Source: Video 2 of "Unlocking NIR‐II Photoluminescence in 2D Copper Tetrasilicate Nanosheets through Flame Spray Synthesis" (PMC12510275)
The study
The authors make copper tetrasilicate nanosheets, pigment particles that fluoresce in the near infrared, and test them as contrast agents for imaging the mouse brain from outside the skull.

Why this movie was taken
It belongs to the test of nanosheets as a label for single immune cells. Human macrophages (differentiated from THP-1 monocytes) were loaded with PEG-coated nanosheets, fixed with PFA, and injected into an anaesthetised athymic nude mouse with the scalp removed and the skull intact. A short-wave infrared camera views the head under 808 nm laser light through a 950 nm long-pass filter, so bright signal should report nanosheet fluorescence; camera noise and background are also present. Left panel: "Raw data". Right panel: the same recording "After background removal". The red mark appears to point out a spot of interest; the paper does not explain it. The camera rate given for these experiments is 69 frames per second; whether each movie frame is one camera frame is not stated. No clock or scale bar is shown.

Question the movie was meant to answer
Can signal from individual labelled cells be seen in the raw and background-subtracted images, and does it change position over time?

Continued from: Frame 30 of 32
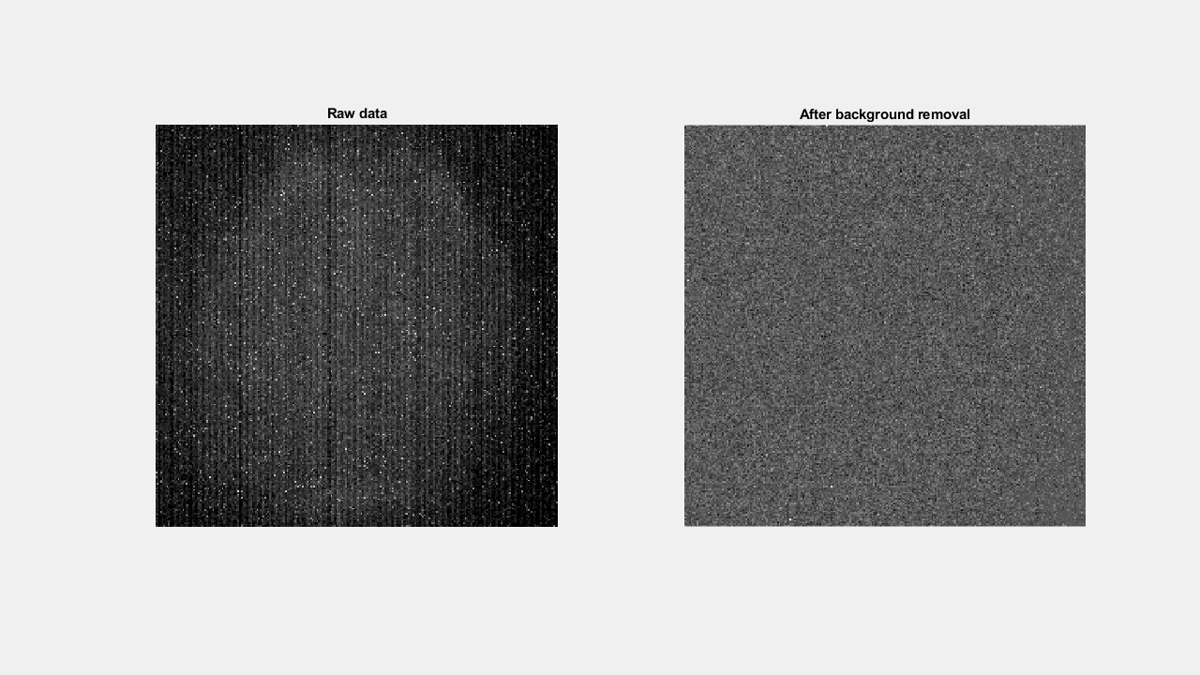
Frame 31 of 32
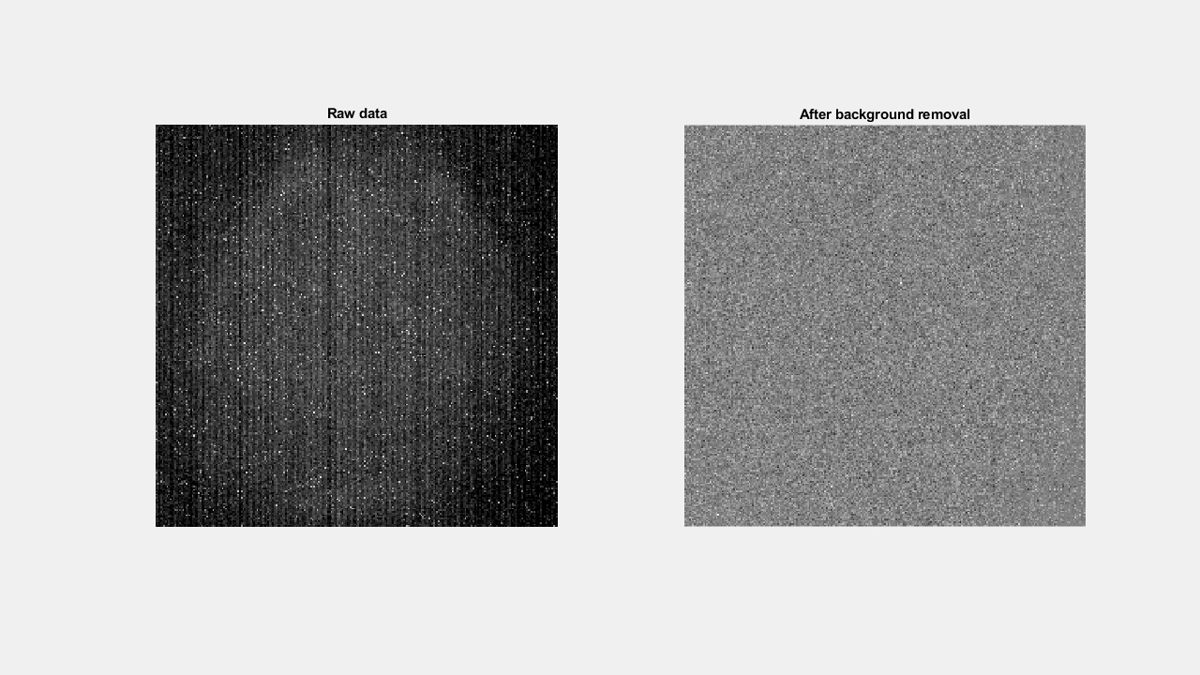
The second macrophage is probably still moving along the midline, but its signal is now too weak to be sure. No mark returns. A faint, spread nanosheet patch lies about 4% of the head glow's width farther toward the narrower end, roughly where the curve leads, though noise elsewhere in this frame is stronger. A sharp speck near the midline is only about one pixel wide and was absent one frame earlier, so it is probably noise.

If the faint patch is the cell, its step is longer than before, near 25 mm/s on the assumed scale and frame rate. A cell that has just left a tributary for the sagittal sinus could speed up in this way, but the centre of so weak a patch can be wrong by several pixels, so a real change of speed is not established.

Nothing persists at the last clear position, so lodging gains no support. Dimming at the midline could reflect thicker bone along the suture, a deeper path or noise. The head glow stays put.

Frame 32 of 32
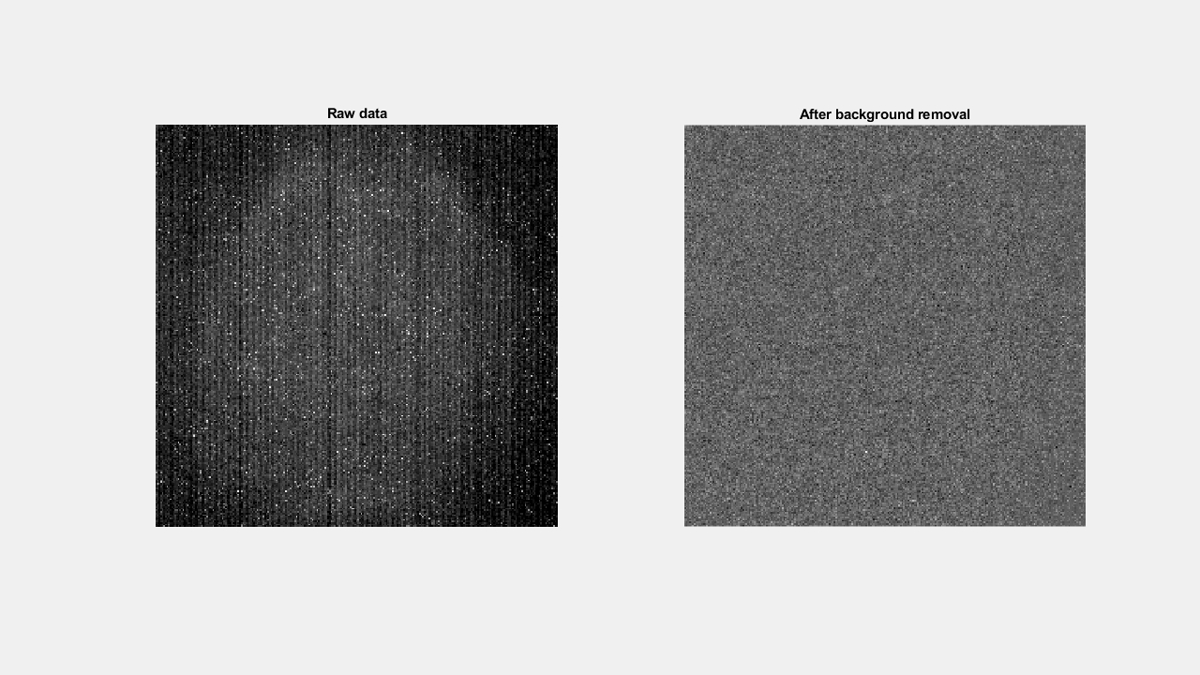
The second macrophage is probably still in view as the recording ends, running along the midline. No mark returns, but a cluster near the apparent midline, another 4% or so of the head glow's width toward the narrower end, is the strongest cell-sized signal on the head. It lies farther ahead than constant speed would predict, so either the cell has sped up or this is another source. The one sharp speck is about a pixel wide and is probably noise, and the head glow stays put.

Overall, two cells account for the directed movement: one that ran straight outward, and one that came inward, curved and turned along the midline. The second ends close to where the first began. That arrangement recalls the rostral T-junction, where the sagittal sinus opens into the left and right rostral rhinal veins (PMC10944460), if the narrower end is the snout. Both cells could then have been leaving the brain by the same venous route.

Fixed macrophages cannot crawl, so blood must carry them. Lodging found no support, but cells stuck throughout could have been subtracted away. If these are consecutive camera frames, the movie spans under half a second.

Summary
The system is the cerebral circulation of an anaesthetised mouse, probably carrying human macrophages as passive cargo. PFA-fixed cells cannot crawl, so blood flow must move them unless the animal itself moves, and the head glow stays put. Their nanosheets fluoresce in the near infrared, which crosses bone well, although the skull blurs each cell into a weak spot.

Two moving candidates account for the signals. In frames 1–10 one runs straight outward toward the edge of the head, about 16% of the head glow's width, and is then lost. A second is faintly suggested in frames 12–15 and clear from frame 16. It moves inward, curves smoothly toward the glow's narrower end and turns along the apparent midline, where it can be traced, with less certainty at the end, to frame 32. It dims in frames 19, 24–25 and 30–31 but stays on course. The mark, shown in frames 1–7, 20–24 and 26–29, covers only the clearer parts of these two paths.

If the movie frames are consecutive camera frames (69 per second), the recording lasts about 0.46 s. If the glow also spans about 1 cm, speeds average roughly 10–16 mm/s, far too fast for capillaries. The second cell seems to speed up toward the midline, perhaps to 25 mm/s at the end.

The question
Yes, for two moving signals; whether each is a single cell is not proved. After background subtraction, cell-sized spots change position along two smooth paths, far more consistently than noise elsewhere. The weakest positions are frames 10, 13–15, 19, 24, 25 and 31, which rest on lying along the path. In the raw data the spots can hardly be told by eye from fixed sensor specks, but they are there: removing the steady pattern from the raw images recovers spots at the same places in most frames, so the subtraction did not create them.

Each spot could still be a clump, or nanosheets released from cells. Stationary cells could have been subtracted away.

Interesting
1. The second path looks like a surface vein joining the sagittal sinus, and it ends close to where the first, outward path begins. In rodents the sagittal sinus drains forward into the rostral rhinal veins through a T-junction (PMC10944460), and the study's other recording shows a vessel crossing the front of the head. If the narrower end is the snout, both cells may have been using this venous exit. I am confident of the paths, moderately of the vein reading and less of the orientation. Imaging an intravascular dye in the same animal and overlaying the tracks would test this.

2. The second cell brightens and fades repeatedly while moving steadily. The label does not bleach (PMC7083911), so depth, uneven bone and noise probably set the brightness. My confidence is moderate. Repeating the track through a thinned skull should even out the signal if bone is responsible.

3. Neither cell visibly lodges, although fixed macrophages should be stiff and larger than capillaries. If these are draining veins, the cells must have passed through the capillary bed, used wider connections between arteries and veins, or been injected close to these veins. My confidence is low, because the injection route is unknown and subtraction hides stationary cells. Counting cells in brain and lung sections would test this.

